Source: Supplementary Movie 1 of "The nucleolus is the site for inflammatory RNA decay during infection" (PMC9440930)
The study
The authors treat mouse macrophages with bacterial lipopolysaccharide (LPS), which activates Toll-like receptor 4, to mimic infection. They look at the form of subcellular organelles and at what happens to inflammatory RNAs in different parts of the nucleus.

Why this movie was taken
It is the live-cell part of the first description of organelle morphology under LPS. The cells are RAW 264.7 mouse macrophages stably expressing GFP-tagged fibrillarin (FBL-GFP, green), a marker of the dense fibrillar component of the nucleolus. The grey background is transmitted light (DIC). It is a single panel, taken on a confocal microscope with a 40x water objective at 37 °C. The methods say images were taken every 10 to 15 min for 15 h after LPS (80 ng/ml in the matching figure). The printed clock runs from 0 to 870 min; the file has more frames than that interval would give, so some may be repeated or interpolated. Scale bar 5 µm. No untreated control is shown.

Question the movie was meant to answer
Does the appearance of the nucleoli in individual living cells change during LPS treatment, and if so, how and when?

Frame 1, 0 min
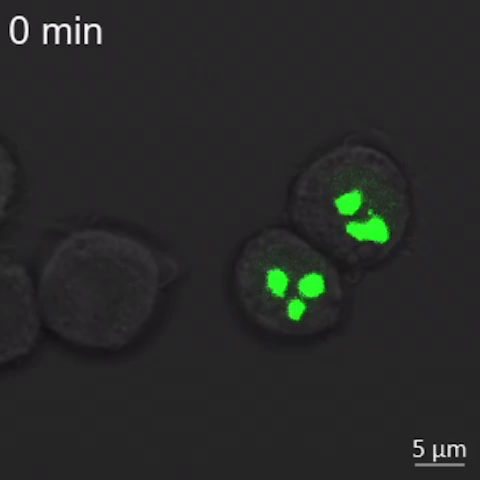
These macrophages are about to turn a bacterial signal into a burst of inflammatory gene expression, and the question is whether their nucleoli reorganise as they do. Nucleoli form around ribosomal DNA: RNA polymerase I transcribes it at the border of the fibrillar centres, fibrillarin in the surrounding dense fibrillar component methylates the new rRNA, and ribosomal subunits assemble in the outer granular component. Because these layers are condensates sustained by ongoing transcription, nucleolar form tends to follow Pol I activity. LPS acts through TLR4 to activate NF-κB and MAP kinases, which could alter that activity, or nucleolar proteins, over hours.

At time zero the cells are rounded, about 10–12 µm across, and look unspread. Two touching cells show FBL-GFP concentrated in a few large nucleoli, with only a faint nucleoplasmic pool. One has three separate, compact bodies of roughly 2–3 µm; its neighbour has one compact body and a larger lobed one, perhaps nucleoli that have fused or lie together, plus a small speck. This variety precedes any visible response, so each cell must be its own baseline. The signal is saturated, hiding the fine fibrillar substructure. The other cells show no clear FBL-GFP, either because they express little or because their nucleoli lie outside this optical section, so they cannot yet report on their nucleoli.

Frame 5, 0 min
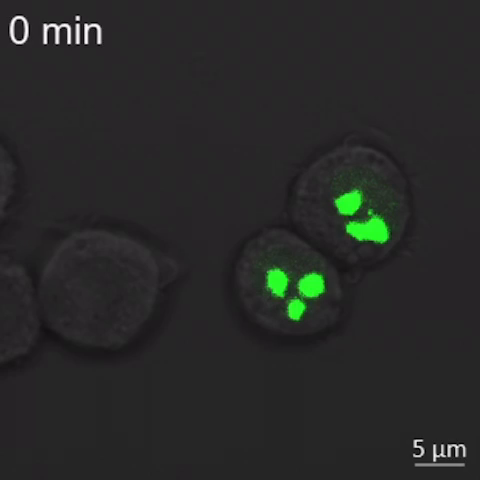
The macrophages show no change here: the three compact nucleoli in one cell, and the compact body, lobed body and speck in its neighbour, keep the same outlines and positions, and the cell borders do not move. Because the clock still reads 0 min and even the fine surface detail of these normally restless cells is identical, this is almost certainly the same time point repeated, so it says nothing about how stable the nucleoli are, or about how quickly TLR4 signalling might reach them. The starting state described earlier therefore remains the baseline for each cell, and any response has to be judged from later clock times.

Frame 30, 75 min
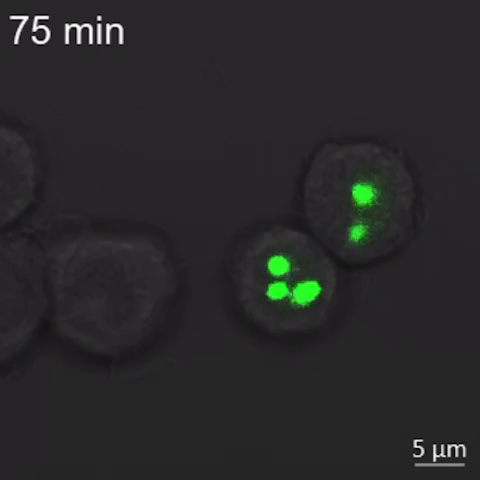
The macrophages keep the same basic nucleolar organisation through the first 75 min, although in other macrophage work NF-κB reaches the nucleus within about half an hour of LPS and early genes such as Tnf are already induced by now. The lower cell of the touching pair still has three compact fibrillarin bodies; they shift relative to one another, with one now close against the largest, as would happen if the nucleus turns or the chromatin holding them moves. Its neighbour keeps two main bodies, the lobed one becoming a smoother, elongated mass by 60 min, perhaps by condensate relaxation or simply by turning.

That body's abrupt shrinkage and blurring at 75 min is probably a shift out of the optical section, not disassembly: two left-hand cells showed FBL-GFP at 45–60 min, then lost it in the same step. At least these cells therefore express the marker, and their nucleoli usually lie outside the section.

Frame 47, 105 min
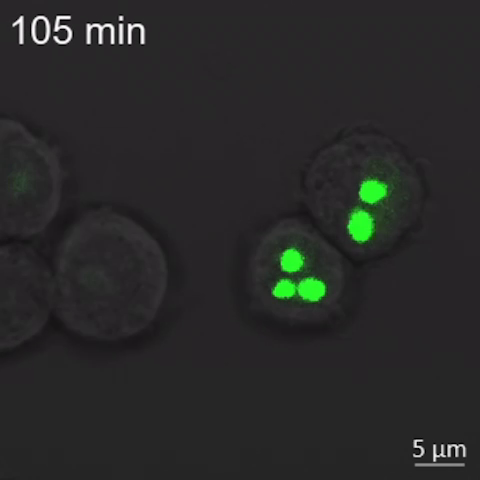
The macrophages still hold their nucleoli together as compact condensates at 105 min, well into the period when other LPS studies find early inflammatory genes strongly induced. In the upper cell of the pair, the body that had shrunk and blurred is back to full size by 90 min and stays so at 105. This strengthens the reading that it had left the optical section, since real disassembly would have to reverse within 15 min.

The lower cell keeps three bodies that change their arrangement slightly, probably as the nucleus turns. Its smallest and largest nucleoli nearly touch at 105 min yet have not merged; anchoring to rDNA on separate chromosomes and the surrounding chromatin may slow coalescence. Faint FBL-GFP haze returns in left-hand cells, consistent with nucleoli just outside the section.

The upper cell's edge looks more ruffled and its cytoplasm more granular. LPS can stimulate ruffling, but the same change of focus could reveal this texture.

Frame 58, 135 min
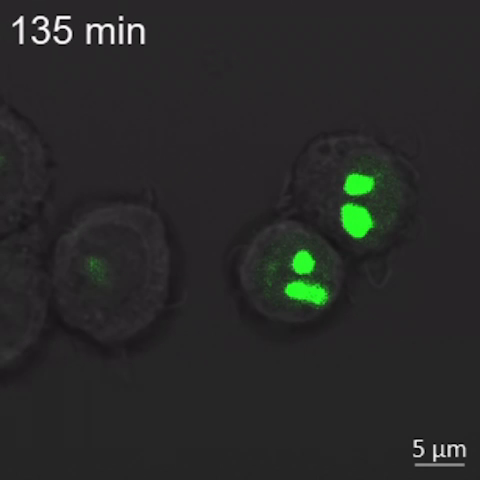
The macrophages are becoming more active at their surfaces, while their nucleoli remain dense condensates whose contacts and outlines shift. In the lower cell of the pair, the smallest and largest bodies touch by 120 min and appear as one rod about 4 µm long at 135, beside the still-separate third body. Nucleoli can coalesce like viscous droplets, so this may be early fusion not yet rounded by surface tension. However, the rod's grainy, dimmer end suggests that part of it is leaving the optical section, so nuclear turning that lines up two nucleoli is equally possible. The neighbour's two bodies become more angular but stay separate, with no sign of fibrillarin dispersing.

The left-hand cell loses its smooth round outline and extends thin projections, and a looped protrusion appears beside the pair. This favours real membrane remodelling over the focus effect suggested earlier. Clear vacuoles in the upper cell could be macropinosomes, but without an untreated control neither can be credited to LPS.

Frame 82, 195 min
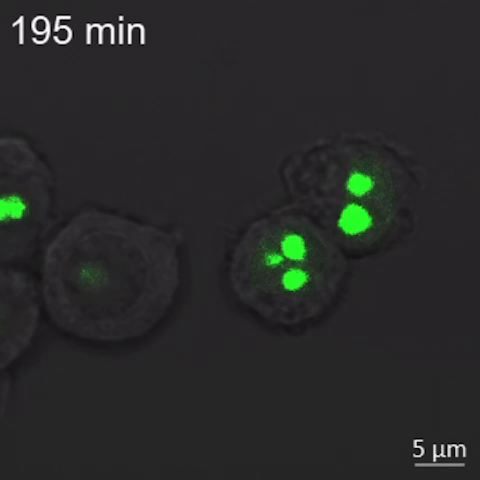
The macrophages still keep their nucleoli as separate dense condensates more than three hours into LPS, and the contact seen in the lower cell of the pair was not a completed fusion. By 150 min the rod resolves into two touching bodies; the smallest then lies between its two neighbours at 165, separates from the larger one by 180, and stands apart and dimmer at 195. Fused condensates would be expected to round into one, so this corrects the possible early fusion: the nucleus was probably turning, or chromatin movement brought the nucleoli together briefly. The smallest body's fading could be shrinkage, but it is more likely leaving the section, because a bright, irregular nucleolus appears in a far-left cell in the same step.

The upper cell's two bodies lose their angular corners and look rounder, though their outlines have fluctuated throughout, so this is not yet a trend. Its margin is more ruffled and its cytoplasm more vacuolated, while the left-hand cell looks broader; spreading is possible, but the section also shifted.

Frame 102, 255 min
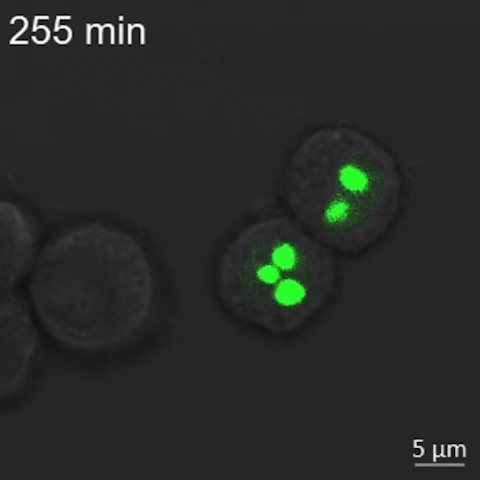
The macrophages enter the fifth hour of LPS without a sustained change in nucleolar organisation: the pair still holds three and two FBL-GFP bodies. In the lower cell, the smallest nucleolus is full-sized at 210 min, small again at 225 and large at 240–255. That reversal supports the earlier reading that its fading was movement through the optical section, not shrinkage. It again nears its neighbours without fusing.

The upper cell's larger nucleolus turns grainy along one edge at 240 and is small and dim by 255. Dispersal of the fibrillar component is possible, but nuclear tilt or a focus shift is likelier: its companion stays compact, and the left-hand cells lack visible nucleoli by 240.

Fine surface projections at 210 and 240 show that the membrane remains active. By 255, however, the cells look smooth and round and the vacuoles are less distinct, so some of the ruffling and broadening noted earlier probably reflected a section nearer the substrate; genuine rounding is also possible.

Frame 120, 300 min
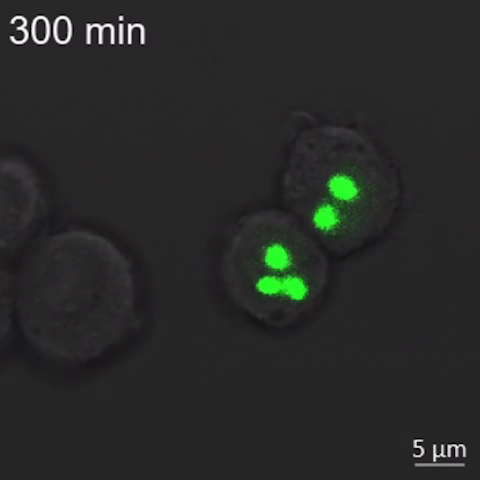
The macrophages still maintain compact nucleoli at five hours of LPS. The upper cell's nucleolus that was small and dim at 255 min is full-sized and round at 270 and 285. That rules against dispersal of its fibrillar component and supports movement through the section; its smaller, ragged outline at 300 probably has the same cause.

In the lower cell, the three nucleoli hold their arrangement until 285. By 300 the smallest lies against the largest, joined by a narrow bridge of FBL-GFP, while the largest looks smaller and less regular. This could be the neck of an early fusion, but saturation can bridge neighbouring bodies, an earlier contact came apart, and a tilting nucleus would also explain the reduced profile.

Ruffles return around the upper cell at 270, and curled protrusions appear at 285 and 300, so any rounding at 255 was brief at most. The left-hand cell changes from round to tapered and back as it shifts, showing continued motility.

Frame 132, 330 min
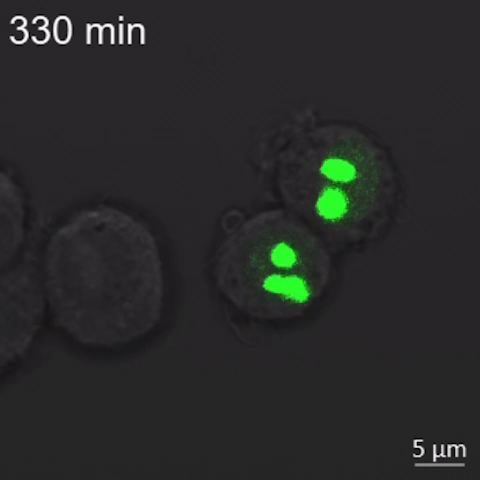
Two nucleoli in the lower macrophage are probably beginning to coalesce. The narrow FBL-GFP bridge at 300 min is a thicker neck in a dumbbell at 315, and by 330 it is almost filled in, leaving one elongated mass. Surface tension widens the neck between merging droplets in this way. The earlier rod at 135 min came apart, though, and nuclear turning plus saturation could hide a remaining gap, so rounding into one body is still needed to confirm fusion. The third nucleolus stays separate; a tiny fibrillarin speck appears beside the group only at 315.

In the upper cell, the ragged nucleolus is large and round again by 315, confirming that its fibrillar component had not dispersed. Its companion is more elongated at 330. The nucleoplasmic haze is easier to see in both cells, but the section probably passes closer to mid-nucleus, so fibrillarin release cannot be inferred.

Ruffling persists, and a ring-shaped protrusion forms on the lower cell. Left-hand cells move about 3 µm toward the pair after 315, while the pair moves much less, which suggests migration rather than stage drift.

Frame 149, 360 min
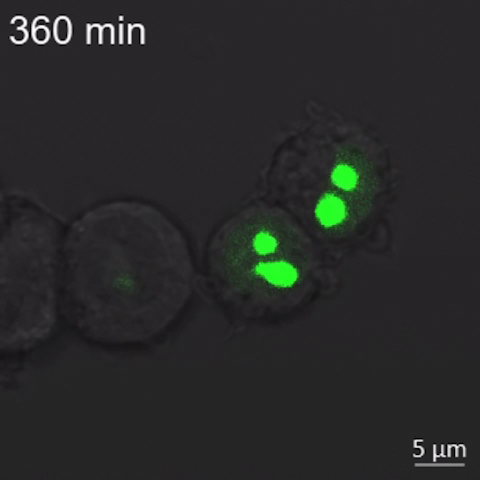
The fusion suspected in the lower macrophage now looks more likely, though it is not complete. By 345 min the neck between its two nucleoli has gone, leaving a smooth ellipse shorter than the mass at 330, as expected if surface tension is pulling merged condensates together. At 360 a narrow end sticks out again, making a teardrop. That could be the smaller nucleolus not yet fully absorbed, held by its rDNA and chromatin, or the two bodies seen from a different angle. The third nucleolus remains separate.

In the upper cell, the elongated nucleolus is a smaller oval at 345 and round at 360, beside its still-distinct round companion. Both are smooth, but earlier rounding reversed, so this is not yet a lasting response.

The left-hand cell continues toward the pair, and by 360 a small protrusion spans the narrowed gap, fitting continued migration. Its faint FBL-GFP patch probably marks a nucleolus just outside the section. Changing loops and fingers on the pair show that ruffling continues.

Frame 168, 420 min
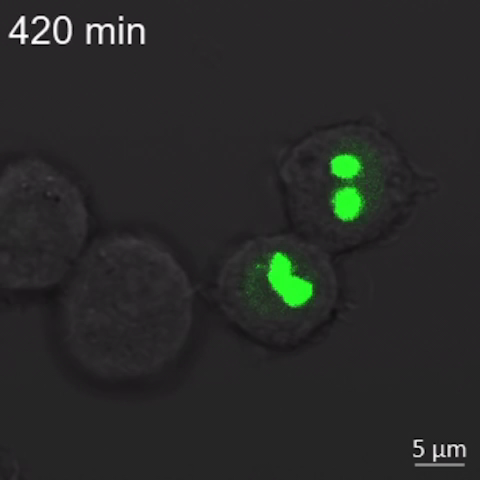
All three nucleoli in the lower macrophage now seem to be gathering into one connected assembly. The third body, separate at 360 min, nearly touches the other two by 375–390, is joined to them by a narrow neck at 405, and by 420 lies in a continuous bent mass about 6 µm long. Progressive neck filling favours coalescence, but saturation or overlap as the nucleus turns could hide gaps, and earlier contacts came apart. The first suspected fusion has not settled either: its mass is long and waisted again at 375 and notched at 390, so the smooth ellipse at 345 was weaker evidence than I suggested. Tethering to rDNA and chromatin may resist rounding.

The upper cell keeps two nucleoli. Both shrink and roughen at 405 but recover by 420, which suggests focus rather than dispersal, as does a far-left nucleolus visible only at 390.

The left-hand cell no longer advances on the pair; thin strands span the gap at 420. The upper cell extends a tapered projection, so its surface remains active.

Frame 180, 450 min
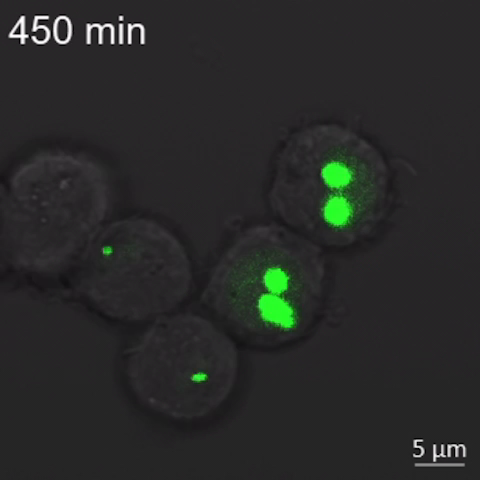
The left-hand macrophage has divided, more than seven hours into LPS. The single cell, about 13 µm across and without a visible nucleolus at 420 min, stretches into an ellipse at 435. By 450 two round cells of about 11 µm lie at its former ends, each close to half the parent's volume, which makes a newly arrived neighbour unlikely. In other cells, mitotic CDK1 activity shuts off Pol I and nucleoli disassemble, then fibrillarin regroups on rDNA as Pol I restarts. The small FBL-GFP spot in each daughter may be that rebuilding, or the edge of a nucleolus outside the section. The parent's missing signal at 420–435 may therefore have been mitotic disassembly, besides the focus effect I favoured.

In the lower cell of the pair, the connected assembly I described at 420 separates into a round body and a larger elongated one, now barely touching. Three-way fusion is not supported, though the larger body may still be two merged nucleoli. The upper cell keeps its two compact nucleoli.

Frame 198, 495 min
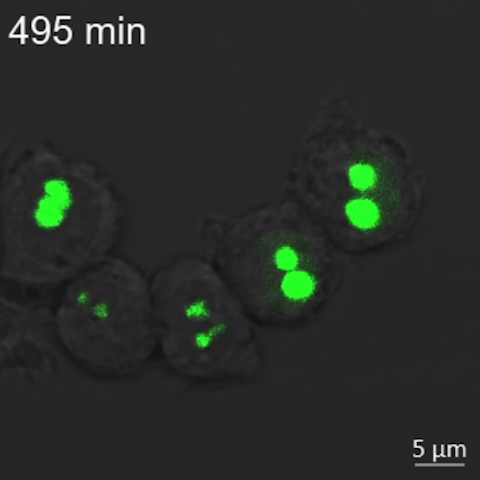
The fusion suspected in the lower macrophage of the pair is now much better supported. Its larger nucleolus, elongated at 450 min, shortens and widens through 465–480 into a nearly round body about 3 µm across by 495. Turning an elongated body end-on should show only its narrow width, so surface tension rounding two merged condensates fits better, though a flattened body turning remains possible. The third nucleolus touches it but stays distinct. The upper cell keeps two compact nucleoli, the lower one broader than at 450.

The daughter cells are probably rebuilding nucleoli. Their spots nearly vanish at 465, then each shows irregular, dimmer FBL-GFP patches by 480–495, unlike the smooth bodies in the pair. Fibrillarin gathering at several rDNA sites as Pol I restarts would produce this, but the faint 465 signal suggests focus also contributes. A far-left cell's large lobed nucleolus, hazy at 465 and bright by 480, probably moved into the section.

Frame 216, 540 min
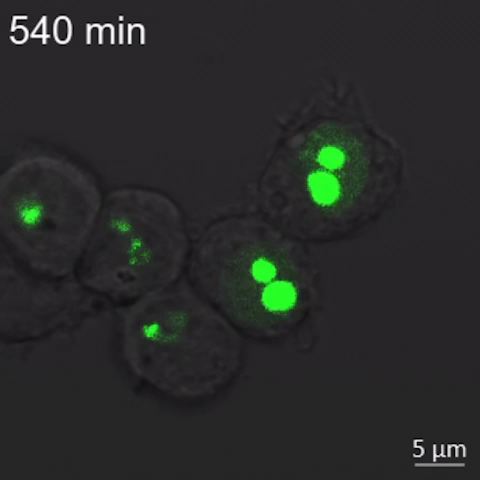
The daughter macrophages still have loose, extended nucleoli about 90 min after they first appeared as two cells. By 525 min one holds two fibrillarin patches joined by a beaded thread about 4 µm long, the other a scatter of spots; at 540 both remain patchy. Fibrillarin strung along active rDNA that has not yet condensed into compact bodies would look like this, so slow rebuilding in early G1 is likely, though an LPS effect cannot be excluded. Their weaker signal also reveals substructure that saturation could hide in the pair.

In the lower cell of the pair, the larger nucleolus bulges at 510–525 but is round again by 540 without splitting, which strengthens the case for fusion. Its smaller neighbour stays in near contact without merging.

The upper cell's nucleoplasmic FBL-GFP rises by about 30% at 510 and holds through 540, while its nuclear profile widens from about 50 to 60 µm². Its neighbour's nucleoplasm does not brighten, so a shared focus or illumination change is unlikely. The nucleus may be flattening, or holding more reporter; its nucleoli are still saturated and are large again by 540, so net release from them is not shown. The far-left nucleolus's shrinkage at 540 is probably focus. The daughters shift around their neighbours, so they remain motile.

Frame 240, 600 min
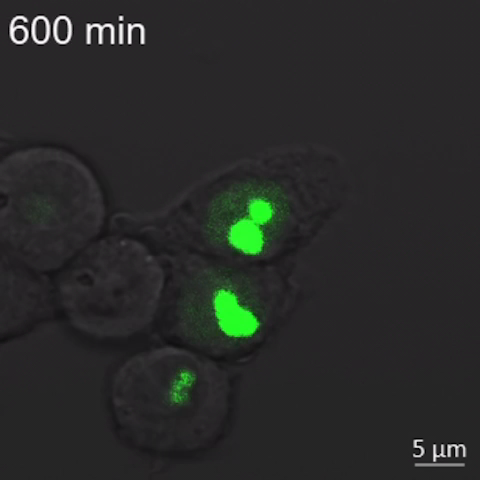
The third nucleolus in the lower macrophage of the pair now seems to be merging with the larger, probably already fused body. From near contact at 555 min, a neck forms by 570 and fills in by 585, leaving one bent mass about 5.5 µm long at 600. The steady widening fits coalescence, but the connection at 405–420 came apart, so only rounding would confirm it. The upper cell's two nucleoli also come into contact by 600; the smaller one's fading at 570 reverses, so it was probably out of section.

The upper cell moves about 9 µm, settles along its neighbour and stretches into a tapered shape nearly 20 µm long. The far-left cell barely shifts, so this is migration and spreading, which LPS can promote in macrophages, rather than stage drift.

In the lower daughter, scattered fibrillarin patches gather into one beaded body about 3.5 µm long, consistent with continuing nucleolar rebuilding. The other daughter's two short rods at 570 vanish by 600; focus loss is likelier than disassembly, as the far-left cell also dims.

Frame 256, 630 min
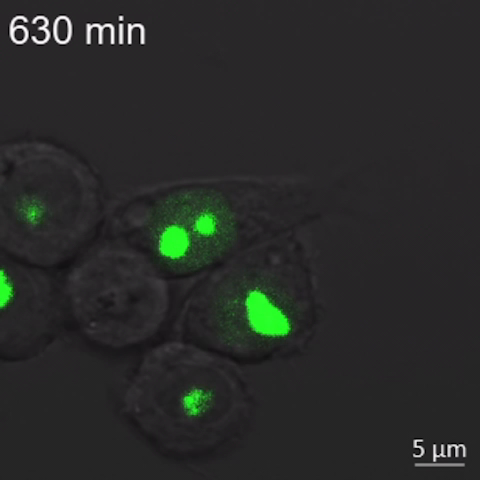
The lower macrophage of the pair is probably still merging its nucleoli. The notch in its bent mass is shallower at 615 min and nearly gone by 630, leaving a smooth teardrop. Surface tension filling a neck fits this, but the mass has barely shortened, so rounding is still unconfirmed. In the upper cell, by contrast, the two nucleoli touching at 600 are apart by 615 and stay round and separate. That contact was transient or only apparent, so touching alone does not commit nucleoli to fuse. The smaller one dims and recovers, as before when it left the section.

The upper cell's nucleus moves about 5–6 µm toward the left-hand cells while its cytoplasm stays stretched the opposite way in a long, thin process. Its neighbour shifts about 3 µm the other way, so the two are sliding past each other.

The lower daughter's beaded body gathers into a shorter, still grainy cluster of about 3 µm, supporting continued nucleolar compaction. The cell in the middle, probably the other daughter, still shows no nucleolus.

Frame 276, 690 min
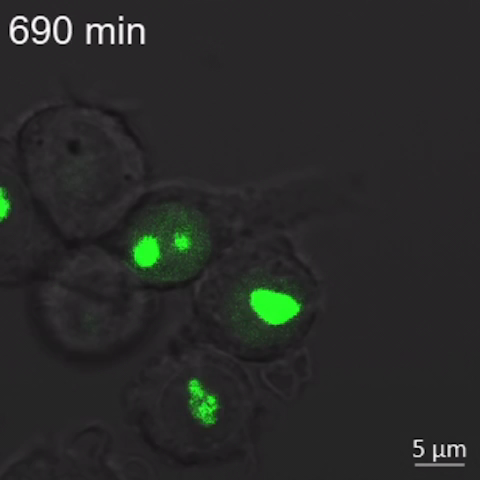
The lower macrophage of the pair still holds its fibrillarin in one continuous body, which makes merging of its nucleoli more convincing, but the body is not yet clearly rounding. It shortens from about 5.5 to 4.9 µm by 660 min without thickening, broadens only at 675, and at 690 is 5.2 by 3.3 µm, still blunt and angular. Surface tension should widen a merged droplet as it shortens; because the body also swings round, a changed viewing angle explains this shortening better. The upper cell keeps two separate nucleoli; the smaller fades at 660 and only partly recovers, more likely leaving the section than dispersing.

The lower daughter's grainy cluster, rounded at 660, becomes a knobbly chain about 5 µm long by 690. This weakens my reading of steady compaction. Four hours after division, slow rebuilding alone is a less likely explanation; active, unfolded fibrillar regions, weaker expression that avoids saturation, or an LPS effect are all possible.

The left-hand cells rearrange by several micrometres while the daughter barely moves, and looped protrusions appear beside it, so motility and membrane remodelling continue.

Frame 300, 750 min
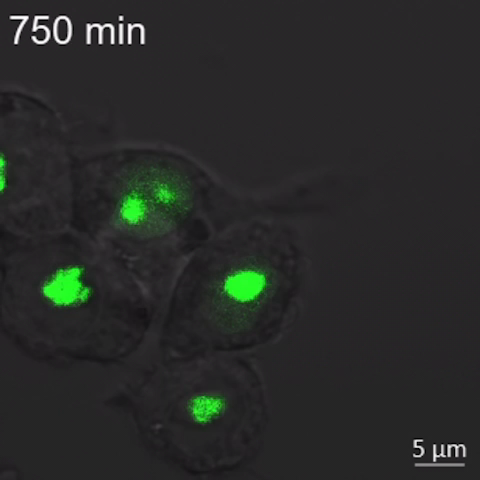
The lower macrophage of the pair keeps its fibrillarin in one body, which supports fusion, but its small smooth oval of about 4 by 3 µm at 750 min is probably an off-centre slice and not final compaction. Its profile falls from about 13 µm² at 690 to 10 at 705, reaches 14 at 735 and drops to 10 again at 750, when both of the upper cell's unfused nucleoli also dim. Better evidence of relaxation is the large 735 profile, 4.8 by 3.8 µm against 5.2 by 3.3 at 690: the body has become wider as it shortened, though its outline is still angular.

The lower daughter's knobbly chain gathers again into a grainy cluster of about 3 µm, so its unfolding was reversible. In the middle cell, probably its sister, patchy fibrillarin appears at 705, showing that its earlier absence was loss of focus. Its similarly open texture hints at a shared daughter state or weak expression.

That cell wedges between the pair by 720. Its nucleolus then leaves the section, but its outline still lies between them at 735, while another left-hand cell moves in beside it, its large nucleolus compact at 735 but notched at 750. The cluster therefore keeps rearranging while the lower daughter barely moves.

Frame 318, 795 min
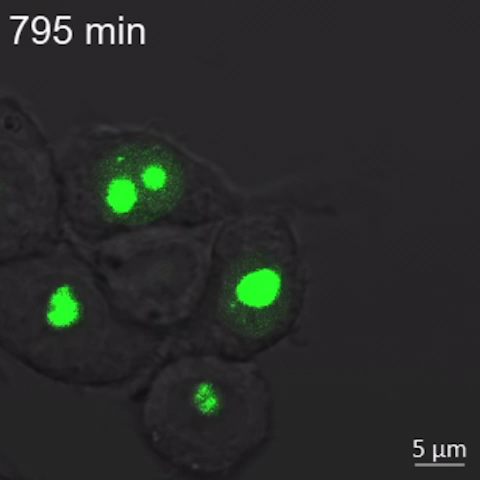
The lower macrophage of the original pair now holds what looks like one nucleolus where it began with three, so its fibrillarin compartments have most likely fused. The body regains a profile of 5.0 by 3.8 µm in one step at 765 min, as the upper cell's two nucleoli also recover full size, so the small oval at 750 was a slice away from its centre. It is angular at 765 but a broad, smooth oval of about 4.7 by 3.7 µm at 795. Compared with 5.2 by 3.3 µm at 690 it is shorter and wider, as surface tension rounding a merged condensate would make it, though a different section could contribute. A fibrillarin speck beside it may be a minor nucleolus or a stray fragment.

The upper cell's nucleoli stay round and unfused, and its nucleoplasm is now brighter with FBL-GFP than in the first hours, so more reporter probably fills the nucleus while the nucleoli stay intact. The left-hand cell's notched nucleolus draws into a compact pear shape by 780. The lower daughter's cluster fades, then returns still grainy, so its open texture persists.

The middle cell is clearly visible between its neighbours, with its nucleolus still out of view.

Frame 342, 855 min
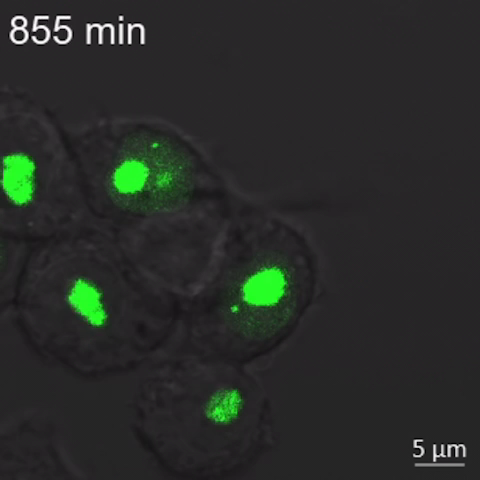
The lower macrophage of the original pair keeps its fibrillarin in one large body of about 4.5 by 4 µm at 855 min. It turns angular at 810 and tilts at 825 but never splits, so stable fusion is now the best reading. The speck beside it also persists, more like a minor nucleolus than a passing fragment.

The upper cell's two nucleoli nearly touch at 810–825 without merging. The smaller is a faint grainy patch by 840 and still is at 855; gradual dispersal is possible, but it dropped in one step, just as the middle cell's nucleolus briefly came into view, so a section shift is likelier. That middle nucleolus is dim and granular, like the lower daughter's, supporting a shared daughter state or weak expression. The lower daughter's cluster broadens to about 3.5 µm and looks more even, perhaps consolidating.

The left-hand cell's compact nucleolus elongates, and another cell's large lobed one enters view as the cluster shifts. Nucleolar form therefore still varies from cell to cell, without a synchronous response.

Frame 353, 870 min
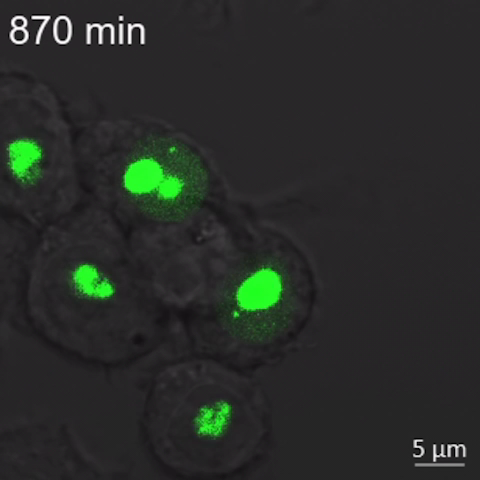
The movie ends with fibrillarin still condensed in every visible nucleolus, but in the original pair more of it now also fills the nucleoplasm. FBL-GFP there is about 75% brighter in the upper cell than in the first 3.5 h, and about 40% brighter in the lower. The nucleoli have not shrunk meanwhile, so rising reporter level or a flatter nucleus is likelier than dispersal. In the upper cell the smaller nucleolus is compact again at about 2 µm, confirming that its faint patch was a section shift. It now meets the larger body at a narrow waist, perhaps the start of coalescence, though earlier contacts there came apart.

The lower cell keeps its single body, a smooth oval of about 5.1 by 3.7 µm with the speck still beside it, so its fusion remains the clearest lasting change in nucleolar form. The left-hand cell's nucleolus becomes notched and two-lobed, and the lower daughter's opens into a lobed cluster, so the consolidation I suggested at 855 min did not hold.

Over 14.5 h, then, fusion-like consolidation was slow and differed between cells. LPS could promote it, but in untreated human cells nucleoli also become fewer and larger through the cell cycle, with fusions taking hours [PMC6879204], and no untreated macrophages are shown.

